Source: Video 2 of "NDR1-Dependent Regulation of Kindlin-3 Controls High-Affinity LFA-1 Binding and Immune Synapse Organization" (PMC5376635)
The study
The authors place mouse T cells on supported lipid bilayers carrying ICAM-1 and antigen (peptide-MHC), and measure binding between the T cell integrin LFA-1 and single ICAM-1 molecules in the immunological synapse, the T cell's contact area.

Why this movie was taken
It is part of the basic description of the single-molecule method. The cell is a naive wild-type OT-II T cell, itself unlabelled. White spots are ICAM-1-GPI in the bilayer, sparsely labelled with ATTO-647N and imaged by TIRF; the method relies on receptors slowing when they bind a ligand. Left: ICAM-1 signal. Right: the same images with tracked trajectories overlaid in colours whose code is not stated. Recorded at 33 ms per frame for about 200 s, reduced to 66 ms intervals; clock in min:s. Image size 9.3 µm × 9.3 µm, presumably per panel.

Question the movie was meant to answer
How do single ICAM-1 molecules move under and around the T cell, and where and for how long, if at all, do they stop?

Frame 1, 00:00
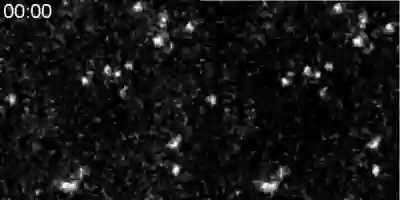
A naive OT-II T cell is sitting on a fluid lipid bilayer that stands in for an antigen-presenting cell. Its T cell receptors can read peptide-MHC there, and its integrin LFA-1 can grip ICAM-1. In T cells generally, receptor signalling works through Rap1, talin and kindlin to shift LFA-1 from a bent, weakly binding form to an extended, high-affinity one, and talin couples the integrin to flowing actin, which loads the bond with force. ICAM-1-GPI is held only by a lipid anchor, so when free it should diffuse quickly, probably near 1 µm²/s. Binding to LFA-1 should slow or stop it, or make it drift with actin, so each pause can report the lifetime of a bond.

At the start, roughly a dozen ICAM-1 molecules stand out, widely spaced enough for most to be followed singly; the unlabelled majority are invisible. Some spots are compact, as expected of molecules that held still during the exposure, while others are faint or elongated, which could mean motion or close neighbours. One frame cannot separate bound from free. No tracks are drawn yet, and the unlabelled T cell leaves its contact edge unmarked, so persistence in place over the coming frames will be the test.

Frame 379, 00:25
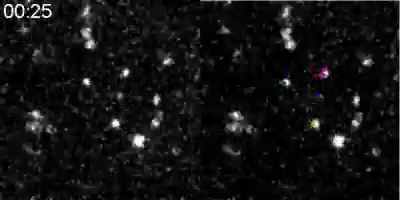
The T cell is probably already holding ICAM-1 through LFA-1. At 1 µm²/s, a free ICAM-1 would typically wander about 4 µm in 4 s, yet a few molecules stay put within an area 2-3 µm across, while most of those around them are never in the same place twice. One has occupied its site since the start, straying no more than about 0.2 µm in 25 s. Another lasts about as long but creeps, steps about 0.25 µm near 15 s and ends roughly 0.4 µm from its origin, as if its integrin were loosely tethered rather than carried steadily by actin. A dim molecule has also held its place since the start, and a brighter one joins by about 13 s.

Two other members of the opening group are gone by 7 and 9 s, through unbinding or bleaching. Brightness was a poor guide, since the dim molecule lasted. About 3 µm from the group, a dim and untracked spot also keeps a fixed site and turns bright from about 8 to 23 s, so immobility alone does not prove LFA-1 binding. A bilayer defect could trap ICAM-1, and one molecule could replace another at a site, so these dwell times are provisional.

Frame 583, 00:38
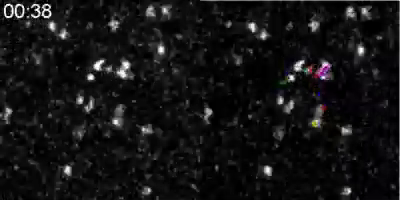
The T cell keeps hold of three ICAM-1 molecules throughout these 13 s, probably through LFA-1, while those around them keep changing places. Two stay within about 0.2 µm. The third shifts 0.3-0.4 µm in the first 4-6 s, then settles within roughly 0.15 µm. Because the three do not move together, stage drift cannot explain the shift, and a defect fixed to the glass fits poorly at this site. About 0.1 µm/s is plausible for actin flow in a T cell synapse, so the cytoskeleton may briefly have pulled this integrin before it was anchored again. A steady inward drag on all the bonds is not apparent.

The dim fourth molecule is last seen near 32 s and gone by 34 s, so it lasted some 33 s from the start; unbinding and bleaching remain indistinguishable. Other ICAM-1 molecules now crowd the held ones, but none has yet proved it can stay. A passing molecule blurs into the third site at 36 s, so its continuity there is less certain.

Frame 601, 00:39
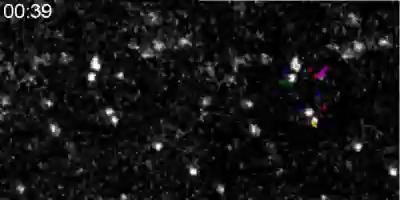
The T cell keeps gripping ICAM-1 within the same small patch while unbound molecules around it reshuffle within fractions of a second. Over about 1 s, molecules at four sites stay within roughly 0.2 µm, at least one more than the three followed earlier. A free ICAM-1 would typically wander about 2 µm in that time, so binding to LFA-1 remains the likeliest explanation. The uppermost of the four stays elongated, so two molecules may overlap there.

A fifth ICAM-1 slows beside the lowest held molecule, lingering for most of the second before shifting about 0.3 µm toward it. That step, made in under a second, looks faster than typical synaptic actin flow; probably this molecule is bound to mobile, poorly anchored LFA-1, or is diffusing free and lingers by chance.

The held molecule to the side, the one with the longest track, dims at the end but is still in place; blinking or loss of an overlapping neighbour could explain this without unbinding.

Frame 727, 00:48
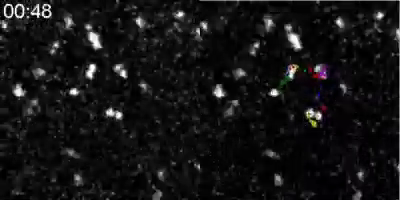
The T cell holds ICAM-1 at all four sites through these 9 s, in which a free molecule would typically wander almost 6 µm, so LFA-1 bonds lasting many seconds remain the best reading. The side molecule regains its brightness by 00:41 without leaving its site, so its dimming was probably blinking rather than unbinding.

The bonds are not rigidly fixed. The lowest molecule shifts about 0.3 µm by 00:42, along its track, then stays within roughly 0.1 µm. The upper two end about 0.3 µm apart instead of 0.6-0.7 µm, mostly closing by 00:44. Such step-and-stop motion suits integrins on a cytoskeleton that slips or rearranges, but the directions differ and show no shared flow.

The fifth molecule is gone by 00:41, so its stop was brief. The blur at the uppermost site resolves into one compact molecule by 00:44, supporting a passing neighbour. By 00:46 a newcomer sits beside the lowest molecule and is still there at 00:48, probably a new bond, though its stay is short so far.

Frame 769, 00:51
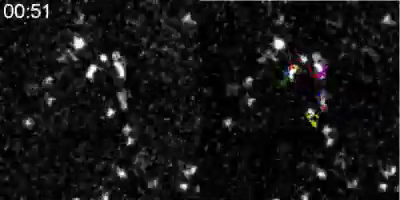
The T cell keeps its four ICAM-1 molecules for another 3 s while making and losing shorter contacts beside them, so this patch probably holds LFA-1 in more than one binding state. The upper two stay about 0.3 µm apart, and the side and lowest molecules hold within about 0.15 µm, although a passing neighbour smears the side one at the end.

The newcomer beside the lowest molecule lasts until 00:50 and is gone by 00:51, about 4-5 s in all. It did not drift away first, which fits a bond breaking or the dye bleaching. Another ICAM-1 lingers against the upper pair for 1-1.5 s and then leaves, perhaps a weak bond to lower-affinity LFA-1 or just slowed passage through a crowded contact.

A third stops about 0.8 µm from that pair by 00:49 and stays within roughly 0.15 µm to 00:51, whereas a free molecule would typically wander almost 3 µm. New stops therefore keep appearing near old ones, suggesting a local cluster of available LFA-1, though a sticky bilayer region remains possible.

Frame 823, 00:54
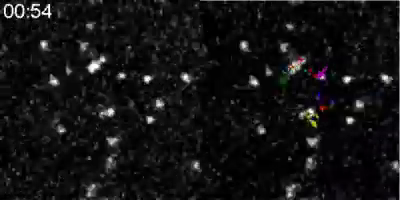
The T cell keeps most of its LFA-1 grip on ICAM-1 but appears to lose a contact it has held since the start. The side and lowest molecules hold within about 0.1 µm, while a free one would typically wander about 3.5 µm; the smear at the side site clears at once, so that was a passing molecule. Of the upper pair, the lower member is last clear at 00:53, some 53 s after the movie began. Passing ICAM-1 then blurs the site, and by 00:54 only its partner is resolved there, in its old position. Unbinding or bleaching could explain this, and a short dark state remains possible. The light beside the survivor at the end is displaced from the lost site, so probably another molecule.

The stop that began by 00:49 persists, now about 5 s within roughly 0.1 µm, which strengthens the case for a real bond. A dim ICAM-1 also lingers for 2-3 s, 0.6-0.7 µm from the lowest molecule, where a track already lies, and is gone from there by the end. It could be a separate weak bond in the same LFA-1 cluster.

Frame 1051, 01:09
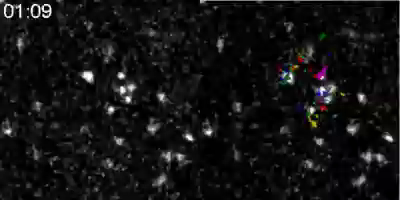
The T cell keeps its two most durable ICAM-1 contacts while the rest of the patch turns over. The side and lowest molecules each stay within about 0.15 µm for these 15 s, when a free one would typically wander almost 8 µm, so firmly anchored LFA-1 is the best reading.

The upper contacts end. Two molecules remain there about 0.6 µm apart: the survivor of the upper pair, last seen at 01:03 after some 26 s, and the stop that began by 00:49, last seen at 01:01. Unbinding or bleaching could end either.

New contacts form too. About 1.3 µm from the side molecule, an ICAM-1 stays almost fixed from 00:55 to 01:03, gains a track, and is gone by 01:04. By 01:08 another stops within about 0.1 µm of the upper-pair position vacated at 00:53 and is still there at the end, so LFA-1 at that spot may have captured a second ligand. By 01:09 three molecules crowd between the side and lowest contacts, near older tracks. They may be meeting a cluster of available LFA-1, but only one could have been there at 01:07, so chance crowding is not excluded. Stops appearing farther out could mean a spreading contact or simply more sampling.

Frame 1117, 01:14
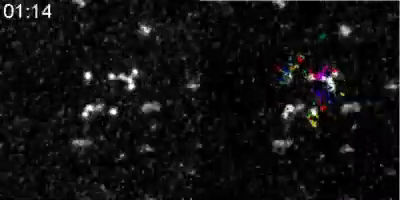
The T cell now holds more labelled ICAM-1 at once than before, mostly in one dense group around the side contact. The side and lowest molecules again stay within about 0.15 µm, and the one at the reoccupied upper site within about 0.1 µm. Of the three that crowded between the side and lowest contacts at 01:09, one stays within about 0.15 µm for the full 5 s, when a free one would typically wander about 4.5 µm. Another shifts about 0.2 µm, lasts 3 s and is gone by 01:14, while the third had already held for about 4 s and is gone by 01:10. The crowding was therefore mostly real stopping, not chance as I had allowed.

Two more ICAM-1 molecules join: one stops by 01:11, the other by 01:13; both gain tracks and remain at the end. Another stops by 01:12 below the reoccupied upper site, about 1.2 µm from the lowest contact, with a neighbour from 01:14.

Locally clustered, active LFA-1 probably explains this, perhaps with rising avidity, but so short a burst could be sampling, and a sticky bilayer region remains possible. Neighbours barely move together, so shared actin drag is not evident.

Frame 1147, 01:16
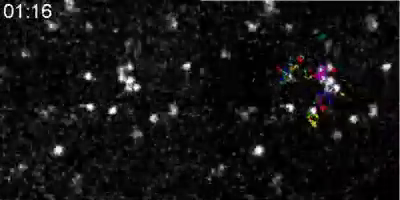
The T cell keeps six ICAM-1 molecules almost still through most of these 2 s, while shorter stops beside them end. The lowest contact and the molecule at the reoccupied upper site again stay within about 0.1 µm, when a free one would typically wander almost 3 µm. Below the upper site, the first of two neighbours is last clear late in 01:14, after about 3 s; the second, which stopped just before, holds as tightly as the durable contacts and is probably a real bond.

The dense group thins from about five to three by 01:15, with the side contact still among them. The lowest survivor appears to move about 0.2 µm early, then stops, while the other two hardly shift, suggesting anchors that slip individually rather than shared actin drag. Two more ICAM-1 molecules appear in the group at the end, but neither has yet shown it can stay.

This quick turnover weakens the case for steadily rising avidity and better fits a cluster of LFA-1 making bonds of mixed lifetime, though unbinding and bleaching remain indistinguishable. Smeared molecules below the lowest contact for about 1 s never settle, so they are probably unbound or very weakly held.

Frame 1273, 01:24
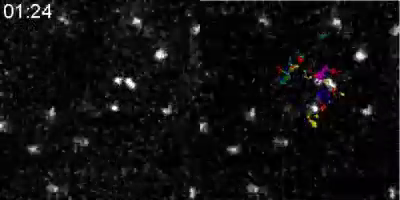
The T cell loses the ICAM-1 at its reoccupied upper site and the one below it. The first holds within about 0.1 µm until 01:22 and is gone by 01:23, after some 15 s; the second ends by 01:20, after about 6 s. An ICAM-1 about 1 µm away at 01:23 could be the released molecule or a stranger, and bleaching is equally possible, so each stay is a minimum bond lifetime. The lowest contact persists, shifting only about 0.1 µm.

The dense group settles to three ICAM-1 molecules. One is in place by 01:17, about 0.2 µm from where the side contact was last clear, and then stays within about 0.1 µm. It may be the side contact itself after a step, or a replacement; the side contact had by then lasted at least a minute. The other two close from about 0.5 to 0.3 µm apart, again suggesting integrins that rearrange locally while still anchored. A free molecule would typically wander almost 6 µm in these 8 s, so the LFA-1 cluster probably does hold some ICAM-1 for many seconds, alongside the quick turnover stressed earlier. Further molecules in the group are gone within 1-3 s.

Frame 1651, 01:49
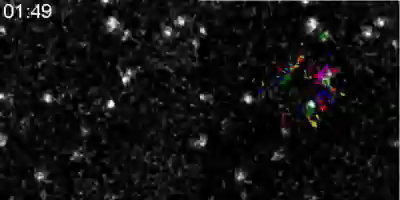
The T cell's LFA-1 cluster thins to two lasting ICAM-1 contacts. Of the three molecules in the dense group, one is gone by 01:28 and a second by 01:33. The remaining one stays within about 0.1 µm to 01:49, when a free molecule would typically wander 10 µm. The lowest contact persists too, now for more than a minute, probably as one very long bond.

The lowest contact creeps about 0.25 µm in 25 s, toward the middle of the patch, while its partner barely moves, so this is not stage drift. At some 0.01 µm/s, it is far slower than typical synaptic actin flow, which suggests an anchored integrin that slips occasionally.

Fewer ICAM-1 molecules wander the surrounding bilayer by the end, about 7 in view at a time against 11-12 early in this interval, so the labelled supply is lower but not gone. A neighbour 0.5 µm from the upper survivor at 01:41 is gone by 01:45, and light beside that survivor at 01:49 is unproven. New short tracks farther out suggest brief stops beyond the cluster. Fewer lasting captures could mean less labelled ligand, less available LFA-1, or chance.

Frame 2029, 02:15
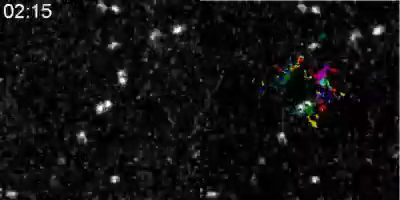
The T cell's LFA-1 cluster takes on new ICAM-1, so the thinning by 01:49 was probably not a lasting loss of available integrin. By 01:55 a molecule stops about 0.5 µm from the lowest contact and stays within about 0.2 µm to 02:15, when a free one would typically wander about 9 µm. The lowest contact itself shifts only about 0.2 µm and has now been followed for over a minute and a half. If that is one molecule, its dye outlasts many of the shorter stays, so some of those probably ended by unbinding. Other light near this pair at 01:54 and 02:06 lasts under a second each time, so those were probably passing molecules.

The upper survivor stays within about 0.1 µm but goes dark from 01:59 to 02:00, then reappears at the same place. A dye that blinked while its bond held is the simplest reading, though a new ligand caught by the same LFA-1 is possible. Another ICAM-1 stops about 0.5 µm below it from 02:05 to 02:13. By 02:15 that one has been lost and a different molecule sits just above, while the survivor has not moved.

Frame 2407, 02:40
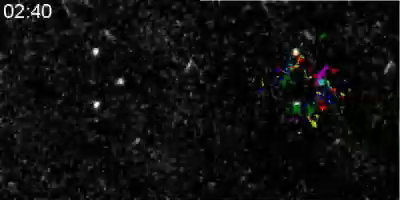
The T cell loses its longest-lived ICAM-1 contact while two others persist and visitors pass through. The upper molecule stays within roughly 0.1 µm for these 25 s, when a free one would typically wander about 10 µm, and the neighbour above it is gone by 02:19.

In the lower pair, both molecules hold until 02:26. The one nearer the upper contact is gone by 02:27, through unbinding or bleaching. It is the older of the two, the lowest contact followed since at least 00:42, so it probably stayed for about 105 s; over that time it crept about half a micrometre toward the middle of the patch, far slower than synaptic actin usually flows. Its younger partner, held since 01:55, stays but creeps about 0.2 µm, again near 0.01 µm/s, which fits anchored LFA-1 that slips slowly.

Several compact ICAM-1 molecules around the cluster at 02:23 have left those positions by 02:27, so compactness again does not prove lasting binding. At 02:40 a bright molecule sits above the cluster near older tracks, but its stay is unproven. Fewer wandering molecules stand out then, perhaps from bleaching or chance, so fewer new captures would not by themselves mean weaker LFA-1.

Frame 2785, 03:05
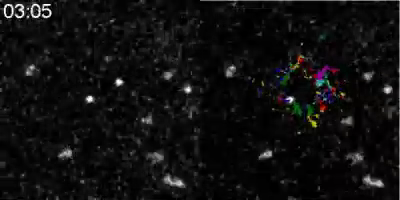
The T cell keeps its upper and lower ICAM-1 contacts and briefly gains several more, so its LFA-1 can still make bonds. The upper molecule again stays within about 0.1 µm. The lower one shifts about 0.4 µm, most of it in a quick step of about 0.3 µm at 02:55, while the upper does not follow; its anchor may have slipped alone, or another molecule replaced it.

Beside the upper contact, two molecules stop by 02:48. One stays within about 0.15 µm to 02:57 and is gone by 03:01. At the other's position, a shift of about 0.4 µm or a replacement occurs before 02:57; that site empties by 03:05. A partner joins the lower contact by 02:54 and leaves after 03:01. Bleaching or unbinding could end each stay. Wandering ICAM-1 is plentiful again, so the scarcity at 02:40 was probably not bleaching.

What I called one cluster now looks more like a ring: accumulated tracks surround a nearly trackless centre, as LFA-1 and ICAM-1 do around central T cell receptors in mature synapses (PMC12996124). Even passing ICAM-1 has hardly ever appeared in that centre, so the ligand itself seems kept out. The lower contact now moves along the ring, yet over longer stays contacts on several sides have edged inward by a few nanometres per second, perhaps slow drag through slipping anchors.

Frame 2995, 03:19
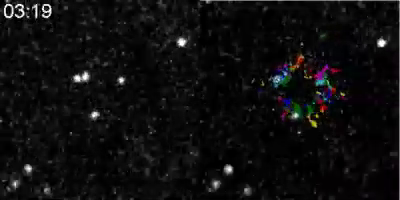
The T cell keeps its upper ICAM-1 contact and builds a new group on the opposite side of the ring, so its LFA-1 is still capturing ligand after more than three minutes. The upper molecule stays within about 0.15 µm over 14 s, when a free one would typically wander about 7 µm. Across the empty centre, one ICAM-1 stops by 03:08 and a second by 03:12, 0.3-0.5 µm apart. Both gain tracks and are present at 03:19, probably as real bonds, although the second moves more and could include replacements; a third beside them at 03:12 is gone by 03:14. The group lies within about 0.2 µm of the position held from the start to 00:53 and again from 01:08 to 01:22, so this spot on the ring has been used repeatedly.

The lower contact holds until 03:13 and then appears about 0.5 µm farther out within a third of a second. That is far too fast for actin flow, so it is probably lost and replaced, or it unbinds and is caught again. The molecule there keeps shifting, by about 0.7 µm along the ring to 03:17, as if bound to mobile, poorly anchored LFA-1.

Compact molecules far outside the ring at 03:19 have not shown they can stay. New tracks still avoid the centre, which supports an LFA-1 ring, but its composition is unlabelled.

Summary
The T cell probably uses LFA-1 to capture ICAM-1 molecules that otherwise diffuse freely in the bilayer, at about 1 µm²/s. From the start it held a few within a few tenths of a micrometre. One lasted about 53 s, the side contact at least 60 s, and the lowest about 105 s, to 02:27. The upper contact present at the end had been in place since 02:00, and probably since 01:14 with a one-second dark spell. Many other stops lasted only 1-15 s. Around 01:09-01:14 several molecules stopped side by side. By 01:49 two lasting contacts remained, yet new captures continued at 01:55, 02:48 and 03:08-03:12, so available LFA-1 was never exhausted.

Stops accumulated as a ring about 3 µm across, resembling the LFA-1 zone of mature synapses. Its centre stayed almost free even of passing ICAM-1 throughout. Held molecules stepped independently, but on average they edged toward the centre at about 0.004 µm/s, some twenty times slower than reported synaptic actin flow (85-95 nm/s in Jurkat T cells, PMC5778112). This suggests anchored integrins that feel a weak, slipping inward drag. Each lifetime is provisional, because bleaching or unbinding can end a stay and replacement can prolong one.

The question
Partly answered. Most ICAM-1 molecules move quickly and do not persist, while some stop for about 1 s to more than a minute and a half, mainly in a ring beneath the cell. At 00:00 bound and free molecules cannot be told apart. Persistence through 00:48, the group at 01:14 and the contacts at 01:49 show stopping, and the accumulated tracks at 03:19 best show where.

The contact edge, LFA-1 and T cell receptors are unlabelled, the tracking criteria are unstated, and no blocked-LFA-1 control is shown. The authors' cell-free recording shows few stays beyond 3 s, but it is noisy. One dim spot stayed fixed for about 85 s some 3 µm from the ring's centre, so some immobility may not be LFA-1 binding. Bleaching and unseen replacement further limit the lifetimes.

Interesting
1. The ring's centre, about 1 µm wide, is nearly empty of ICAM-1 itself: roughly tenfold fewer molecules appear there than in equal areas outside, from the first minute on. Lack of active LFA-1 alone would let free ICAM-1 pass through, so exclusion is likelier, perhaps by a tight or crowded receptor contact. Fairly sure of the pattern, unsure of the cause. Test: label T cell receptors and measure membrane spacing there while tracking small and tall free bilayer molecules.

2. Held molecules edge inward from several sides, very slowly and out of step; 13 of 16 stays longer than 10 s ended closer to the centre. Slipping anchors on inward-flowing actin would explain this. Moderate confidence, from one cell. Test: image F-actin simultaneously, then disrupt actin or the talin linkage.

3. Long and brief stays occur side by side, and one spot was occupied at 00:00-00:53, 01:08-01:22 and again from 03:08. LFA-1 clusters may mix affinity states or favour rebinding. Low to moderate confidence. Test: compare lifetimes at several laser powers to correct for bleaching, with LFA-1 blocked or activated by manganese, and test site reuse against randomised positions.

